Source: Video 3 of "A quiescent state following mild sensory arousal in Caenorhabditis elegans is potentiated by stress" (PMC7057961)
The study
The authors keep single worms in the wells of a multi-well device (WorMotel), expose some to cellular stress such as UV-C light, deliver mild aversive stimuli (substrate vibration or blue light), and measure movement before and after by subtracting consecutive frames.

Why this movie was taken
It shows an individual control animal that was not exposed to UV, for comparison with UV-treated animals. Wild-type worm, normally a young adult hermaphrodite in these experiments, in one well filled with agar or agarose and seeded with OP50 bacteria. Dark-field imaging under red LED light, greyscale, no fluorescent marker; the worm appears bright on a dark background. The stimulus is a 1 kHz, 1 s vibration from a loudspeaker coupled to the device, at t = 0 on the printed clock; the device itself may shift slightly in the image at that moment. One frame per second, from t = -30 s to t = 89 s. Single panel. Scale bar 1 mm.

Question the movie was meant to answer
How does the movement of an unstressed worm compare before and after the vibration, and over what time?

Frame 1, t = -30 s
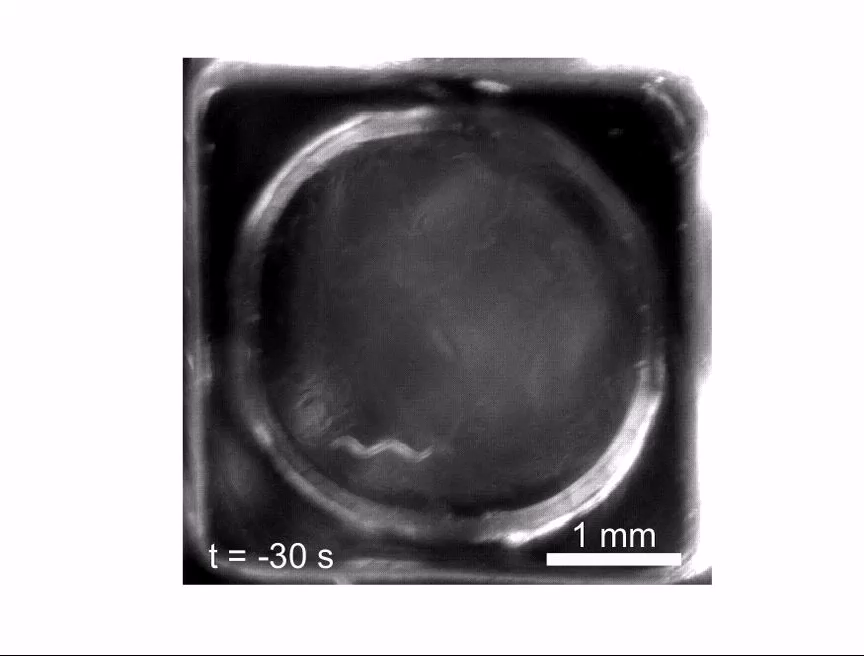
A single adult *C. elegans* lies on food in its well, its body thrown into a short series of alternating dorsal and ventral bends. In this animal, 95 body-wall muscle cells work against a pressurised, elastic cuticle. Cholinergic motor neurons contract one side while GABAergic neurons relax the other, and waves of bending passed along the body push the worm over the agar. From other work, AVB and PVC interneurons promote forward crawling, and AVA and AVD promote reversal. Substrate vibration is sensed largely by the touch receptor neurons (ALM, AVM, PLM) through MEC-4 channels, and they feed these interneurons, so a vibration can trigger reversal or faster crawling.

The experiment probes how strongly this circuit raises movement and how long the arousal lasts. UV damage is known to induce sleep through the ALA and RIS neurons; this unexposed control shows the response without that drive.

Thirty seconds before the stimulus, the worm sits near the well edge with about three regular undulations, a posture suited to crawling and unlike the relaxed, straighter body typical of sleep. One frame cannot show whether it is moving: worms on food also pause mid-wave while feeding. Nor can I tell head from tail at this resolution.

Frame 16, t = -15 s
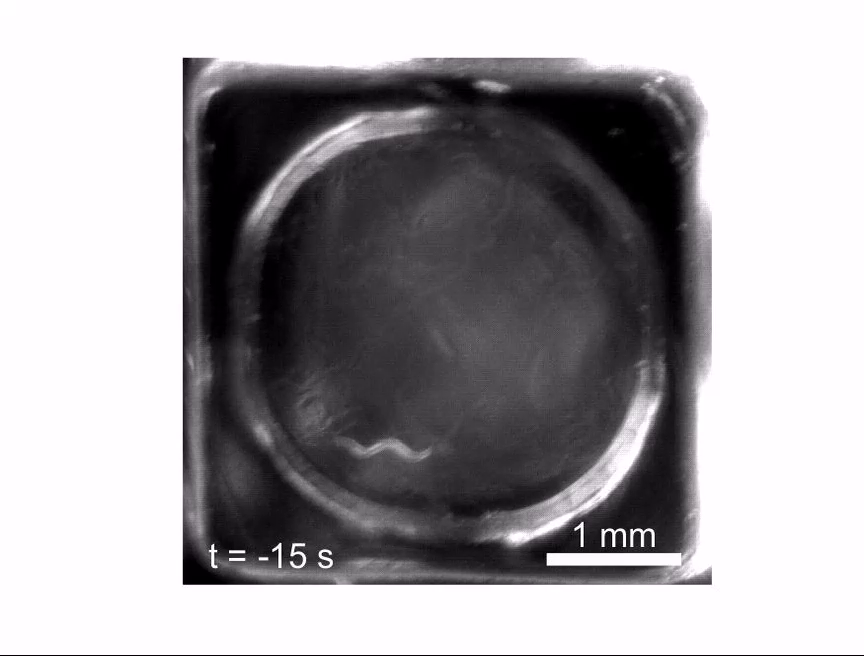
The worm stays almost in place for these 15 seconds, probably dwelling on its food rather than roaming. Its central bends keep their positions on the agar to within a few hundredths of a millimetre, so the motor circuit is not driving sustained crawling. The end nearer the well wall first extends slightly, by about -22 s, then its curve flattens and the tip draws in by about 0.06 mm. At -18 s this withdrawal is matched by a small extension of the opposite end, so the body creeps a little along its own track rather than only adjusting one end. If the wall-side end is the head, this combines foraging movements with a faint backward slip, although a small tail adjustment is also possible.

In other work, serotonin favours dwelling on bacteria and PDF neuropeptide signalling favours roaming. Pharyngeal pumping is not resolvable, so feeding cannot be separated from a quiet pause. The wavy posture I took earlier as pointing away from sleep is weak evidence, because the worm holds it with so little travel. This low baseline should make any vibration-evoked movement easy to detect.

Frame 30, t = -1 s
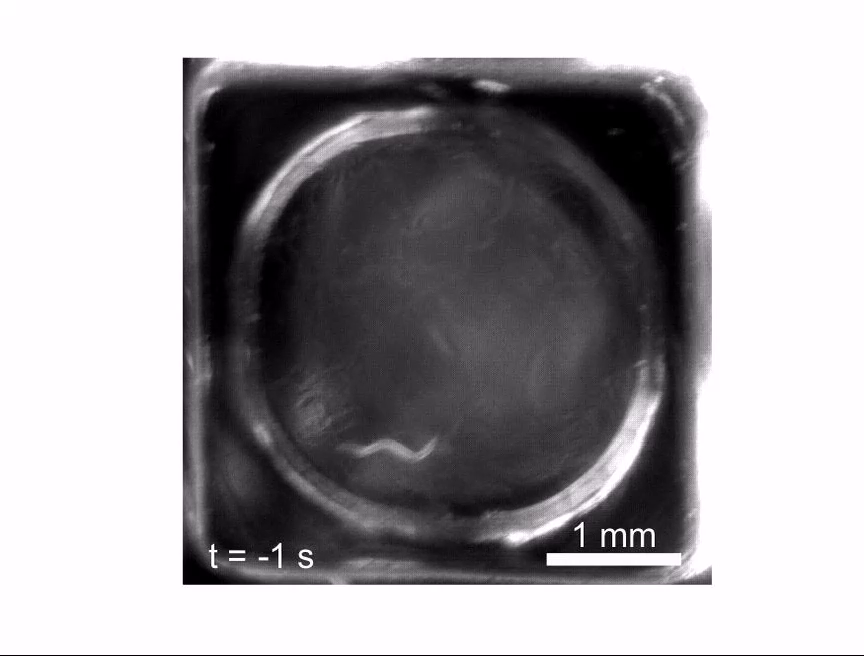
The worm does not simply hold its place before the vibration: it slides slowly back and forth along its own track, which fits dwelling on food better than sleep. Between -15 and -11 s the wall-side tip withdraws and the opposite end advances, each by about 0.1 mm, while the midbody bends keep their positions on the agar and the body passes through them. From about -7 to -2 s part of this slide is undone. The wall-side end meanwhile curves to one side, flattens and bends to the opposite side by about -3 s. At -1 s that end straightens and the whole body slips inward again by about 0.05 mm. The well shifts by about a micrometre in this same frame, so the vibration may already be under way; a spontaneous slip like the earlier ones is the alternative.

The reversing bends make the wall-side end the likelier head, so the slides were probably a slow reversal followed by slow forward creep. In other work, head motor neurons such as SMD and RMD bend the head while the rest of the body is still, and sleeping worms largely lose such movements. The baseline is therefore low but includes brief, weak drive in both directions, so an evoked response should stand out by its speed and distance.

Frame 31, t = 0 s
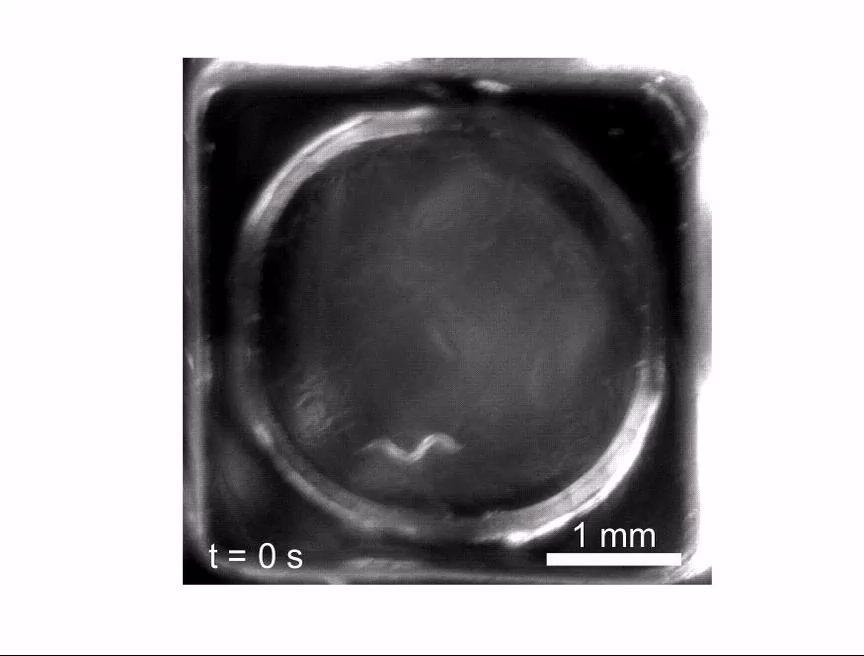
The worm breaks out of its dwelling state around the vibration: in this second it slides roughly 0.15-0.2 mm toward the well interior, its wall-side end trailing. The well itself moved by only about a micrometre, at -1 s, and is back in place, so this is active movement. The two central bends stay nearly fixed on the agar as the body passes through them, and the leading end adds a new bend. Relative to the body, bends therefore travel toward the trailing end, as in the slow slides of the baseline but much faster.

The timing fits touch receptor neurons rapidly recruiting the command interneurons. The small inward slip at -1 s, coinciding with the well's own shift, suggests that the response began then, with the vibration starting slightly before the printed zero; a spontaneous start is less likely but possible. The wall-side end looks dim for about 0.15 mm before the bright gut begins, the length expected of a pharynx, whereas the other end stays bright almost to its tip. This adds to the case for a wall-side head and so for an AVA/AVD-driven reversal, the response of more than 85% of adults to a tap in other work (PMC3750945). Forward acceleration through AVB/PVC is not excluded, because the pharynx itself is not resolved.

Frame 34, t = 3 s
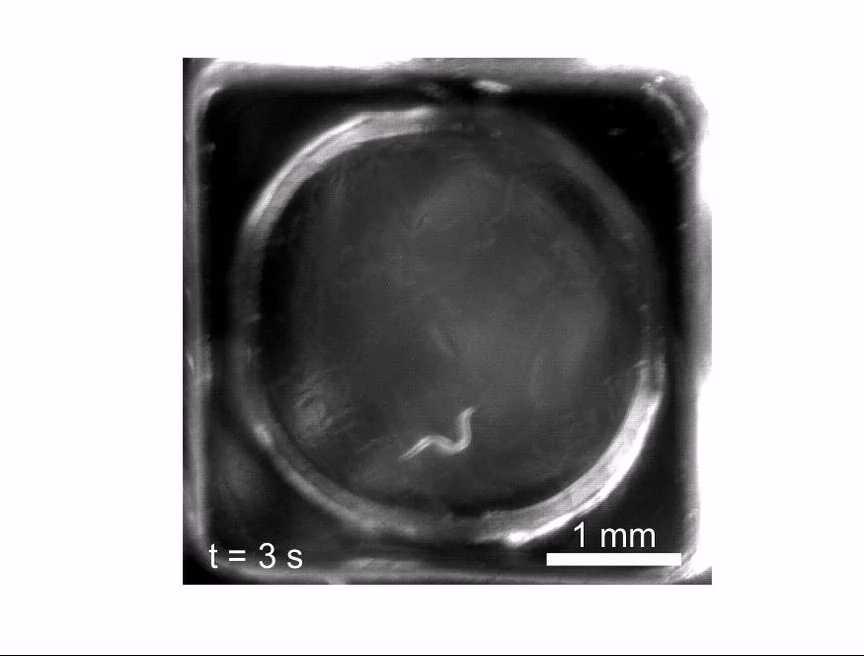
The vibration-evoked burst carries the worm further for about 2 s, then stops almost as abruptly as it began. Most of the travel falls between 0 and 2 s: the trailing end is drawn in by about 0.25 mm, while the leading end swings into a new, deep bend toward the well centre. The older bends stay nearly fixed on the agar as the body threads through them, confirming a coordinated wave running toward the trailing end. From 2 to 3 s the worm nearly holds this posture, with only slight change at the leading tip.

The command interneurons thus appear to have driven a short bout of travel rather than sustained crawling so far. A brief run ending in a pause would suit a reversal, since in other work AVA activity often falls within seconds and a pause can precede renewed forward crawling. The dim, pharynx-length front of the trailing end also favours a reversal, without proving it; which end leads next will help decide. One still second does not show that arousal has ended.

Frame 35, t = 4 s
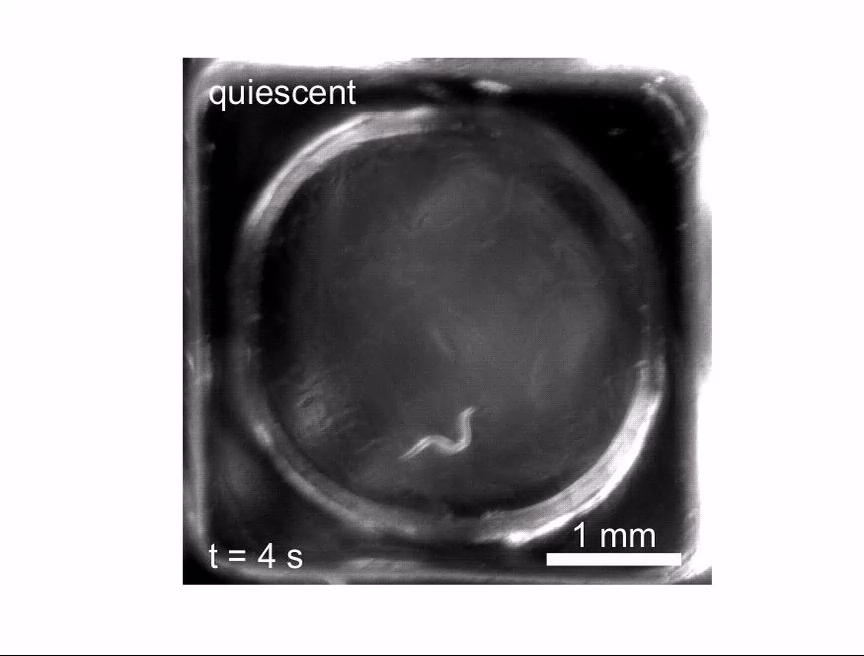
The worm has now stopped moving along its whole length. From 3 to 4 s neither the bends nor the tips shift visibly, and even the leading tip, which still moved slightly a second earlier, is still. The frame is also marked "quiescent", probably the authors' scoring from frame subtraction. The motor circuit has therefore stopped both propagating bends and visibly moving the ends, so the worm is, for this second, at least as inactive as in its near-stationary baseline.

The worm keeps its deep bend rather than relaxing straight. Residual muscle tone could hold it, but so could adhesion to the agar, so posture cannot show whether muscle is active. The arrest may be a brief pause between motor commands, a return to dwelling, or active inhibition, for instance by peptide-releasing neurons such as RIS, which in other work can halt locomotion. Duration will help separate these; one second does not establish sleep.

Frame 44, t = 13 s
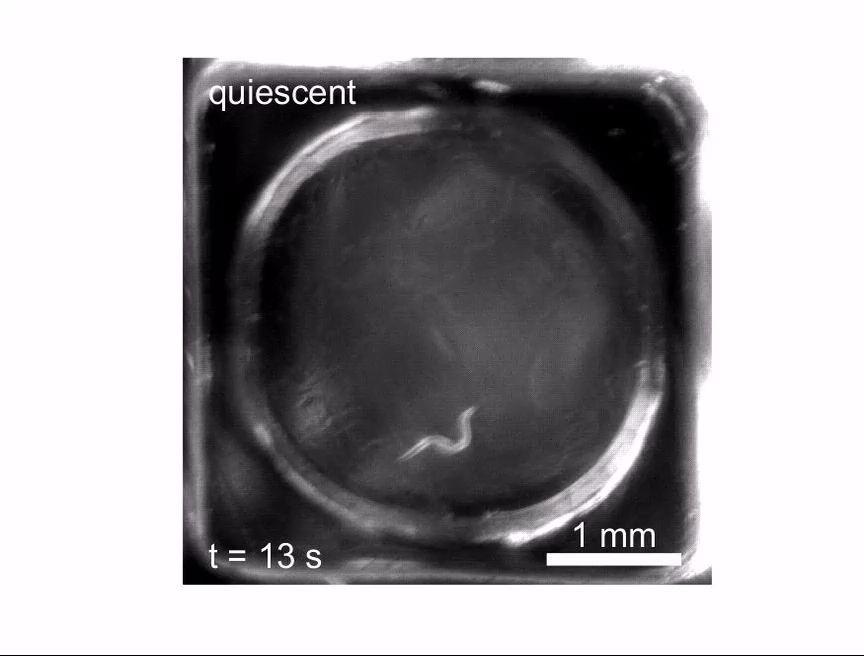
The worm remains at rest for these nine seconds. Its bends stay where the evoked burst left them, with no travelling wave, and the trailing end does not swing; any drift of the leading tip is close to the resolution limit. A random gap between motor commands now looks less likely. The animal also seems quieter than in its baseline, when its ends kept moving while the midbody dwelled, so this is probably more than a return to dwelling.

The unstressed worm has thus answered the vibration in two phases, about 2 s of travel followed by roughly 10 s of quiescence so far, so UV damage is not required for such a pause. Active suppression of head and body motor circuits, perhaps through released neuropeptides or RIS activity, is a plausible guess. A freezing-like defensive pause or chance inactivity in one animal could look the same. Without testing responsiveness, this cannot be called sleep.

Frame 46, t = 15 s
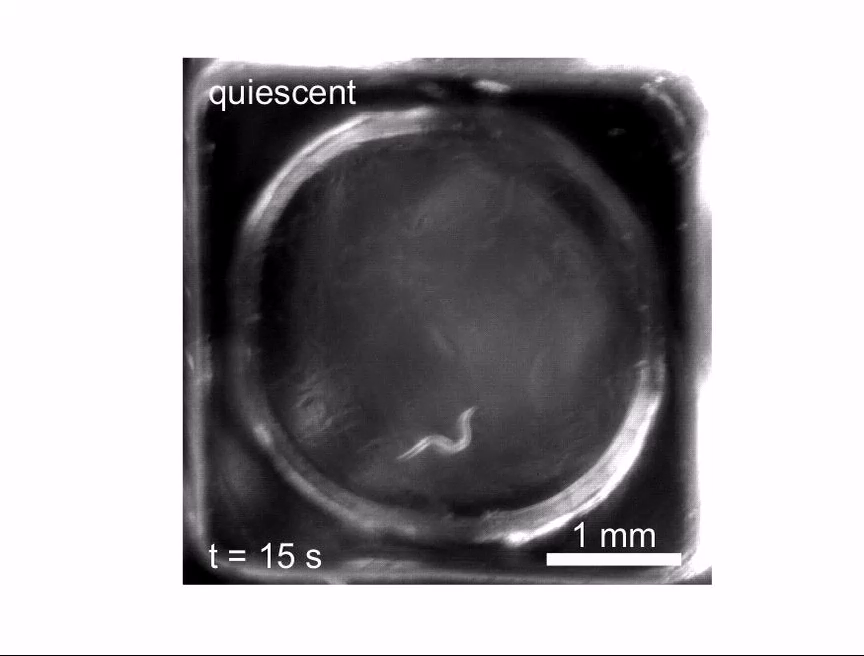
The worm stays almost at rest for two more seconds, its bends in the places where the evoked burst left them. Its one visible act is a faint slip between 14 and 15 s: the wall-side tip pushes out and the inner tip draws in, each by about 0.02 mm, so the body creeps back a little along its track. No further wave enters the body-wall muscle, so neither the forward nor the reversal circuit has resumed sustained travel, and the near-still phase now spans about 12 s.

The "quiescent" label lapses at 14 s and returns at 15 s. Since the body was unchanged from 13 to 14 s and slipped from 14 to 15 s, the score seems to compare each frame with the next one. The slip is toward the wall-side end, so if that end is the head it was a very weak forward push that did not grow into crawling. Motor suppression is therefore strong but leaky, which does not help separate a RIS-type stop from a defensive pause.

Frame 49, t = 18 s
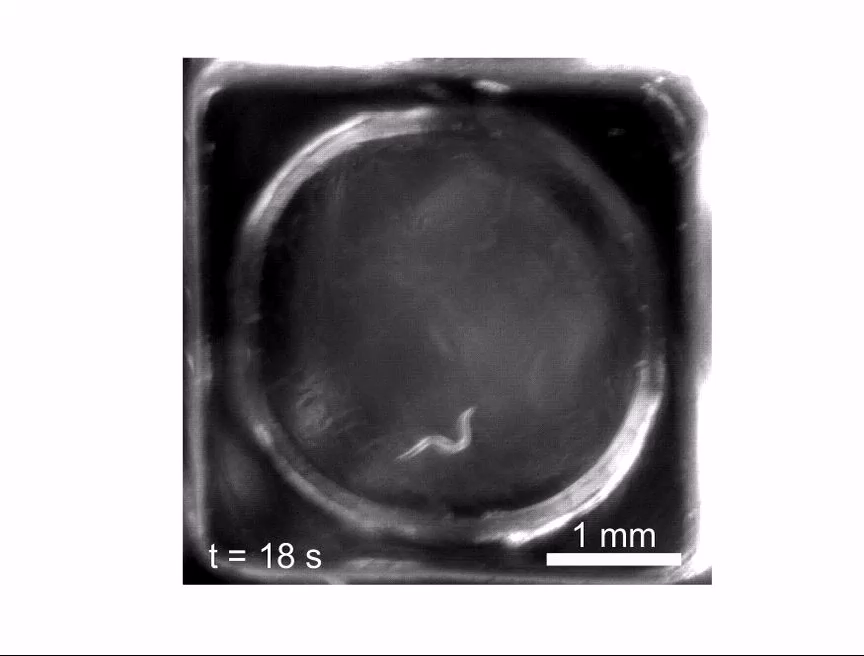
The worm stays at rest from 15 to 18 s, keeping the same deep bend and the same position of both ends after its faint slip, so no travelling wave has entered the body-wall muscle. The near-still phase now spans about 15 s, several times longer than the 2 s burst of travel, which strengthens the case for a maintained quiet state over a brief gap between motor commands.

The "quiescent" label disappears again at 18 s although the posture has not changed since 17 s. At 14 s the same lapse came just before a small slip, and the score seemed to compare each frame with the next one. The lapse may therefore mark the first movement as motor suppression lifts; whether the body or an end shifts in the following second will test that. Until then, I would not call this the end of the pause, and nothing here distinguishes RIS-type inhibition from a defensive freeze.

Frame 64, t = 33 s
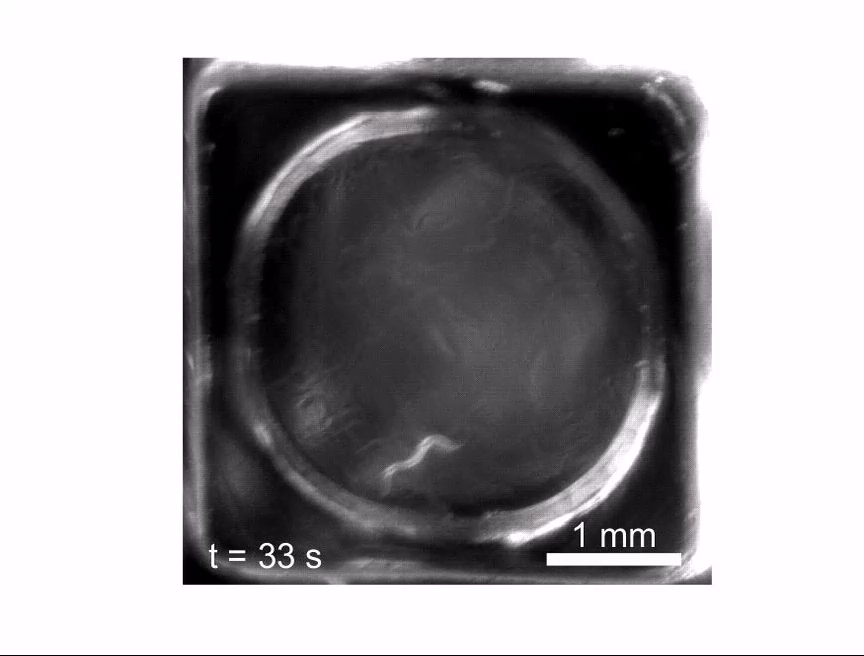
The worm leaves its quiet state and slowly crawls back the way it came, so the motor circuit is released about 18-20 s after the vibration. By 20 s the body has shifted slightly inward, by less than 0.1 mm, a shift reversed by 23 s. Most of the travel comes between 26 and 30 s: the wall-side end leads, and the deep bend from the evoked burst unwinds as the inner end is drawn in by about a quarter of a millimetre. Afterward the wall-side end swings while the inner end barely moves.

This supports the wall-side end being the head, and therefore the burst being a reversal, probably AVA/AVD-driven, now followed by AVB/PVC-driven forward crawling. The lapse of the "quiescent" label at 18 s may thus have marked the onset of movement. Spontaneous recovery within about 20 s suits a transient stop, whether a RIS-type stop or a defensive freeze, better than sustained sleep.

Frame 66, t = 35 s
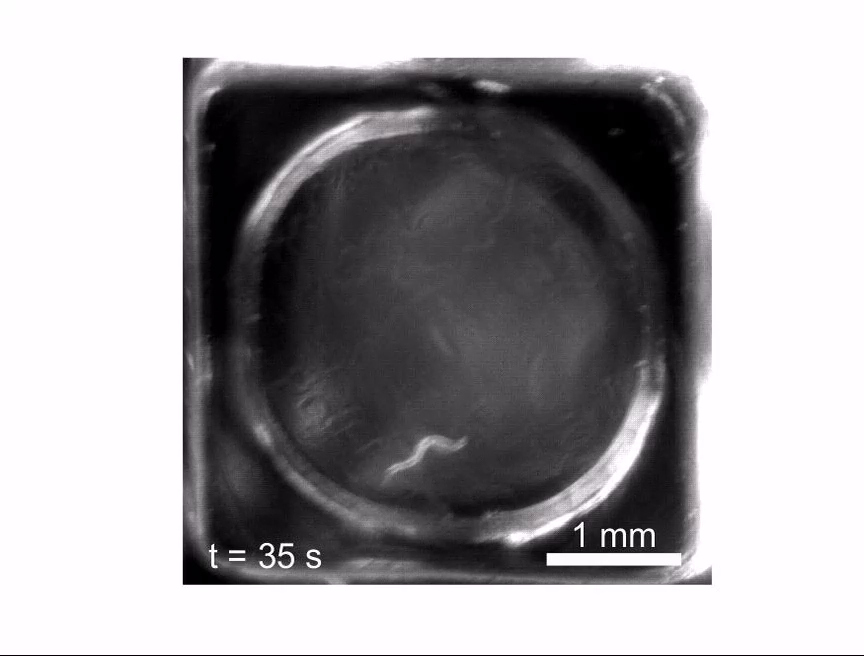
The worm is active again but now edges the opposite way, showing that its motor circuit has not settled into sustained crawling. From 33 to 34 s little changes beyond a slight straightening of the wall-side end. By 35 s that end is drawn in by just under 0.1 mm, while the inner end advances by about 0.05 mm and curls into a new, shallow bend. The midbody bends stay almost fixed on the agar, so this is a small slide of the body along its own track rather than a full locomotor cycle.

If the wall-side end is the head, this is a short spontaneous reversal, probably AVA-biased, soon after forward travel. The inner end looks brighter and the wall-side end fainter, which supports that assignment: gut granules scatter light strongly and the gut runs almost to the tail tip, whereas the pharynx leaves the head dim. The movement resembles the slow slides before the vibration, so locomotor drive is again intermittent after the pause, as in dwelling on food.

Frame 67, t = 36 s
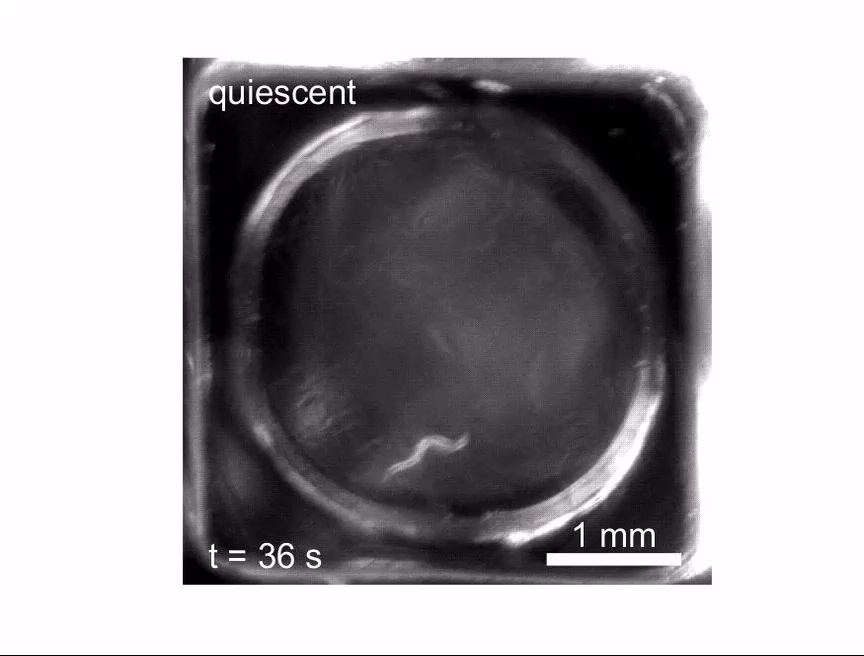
The worm finishes its small slide within this second, so the motor circuit gave only a brief push and did not go on to crawl. From 35 to 36 s the inner tip still curls up by about 0.04 mm and the wall-side end draws in by a similar, smaller amount, while the midbody bends nearly hold their places. The movement continues in the same direction as in the previous second but more weakly, as if the drive is running down. Intermittent drive of this kind fits dwelling on food, though a brief return of the post-vibration suppression is possible.

The "quiescent" label returns now, although the worm has just moved. That agrees with the lapse at 14 s, which came just before a slip: the score compares each frame with the next, so the label here says that the coming second is still. It marks seconds with little displacement, not sleep.

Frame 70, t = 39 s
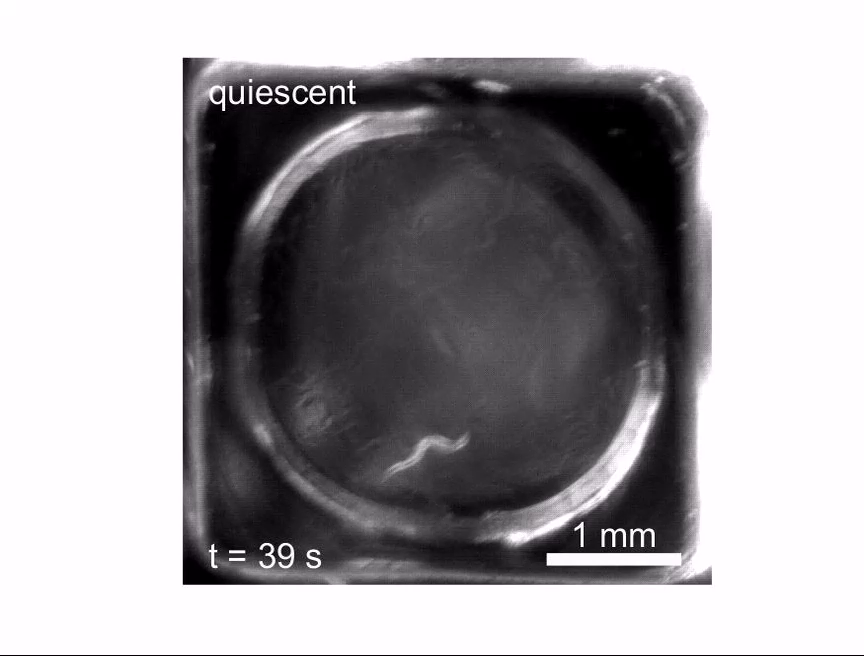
The worm stays at rest for these three seconds: neither the midbody bends nor either end moves beyond the resolution limit, and the "quiescent" label holds throughout. The slight extra curl of the inner tip that I suspected at 36 s does not develop further, so it gives no sign of a head search or of a new bend about to travel along the body.

The second still phase now spans about 3 s, already longer than the gap expected between two pushes of one crawling bout, so the motor circuit has probably dropped back into a low-drive state. Dwelling on food remains a simple explanation. However, the ends are quieter than they were before the vibration, so a weak return of the post-stimulus suppression is also possible. If the ends start to swing while the midbody stays put, dwelling would be favoured; continued stillness of the whole body would favour suppression.

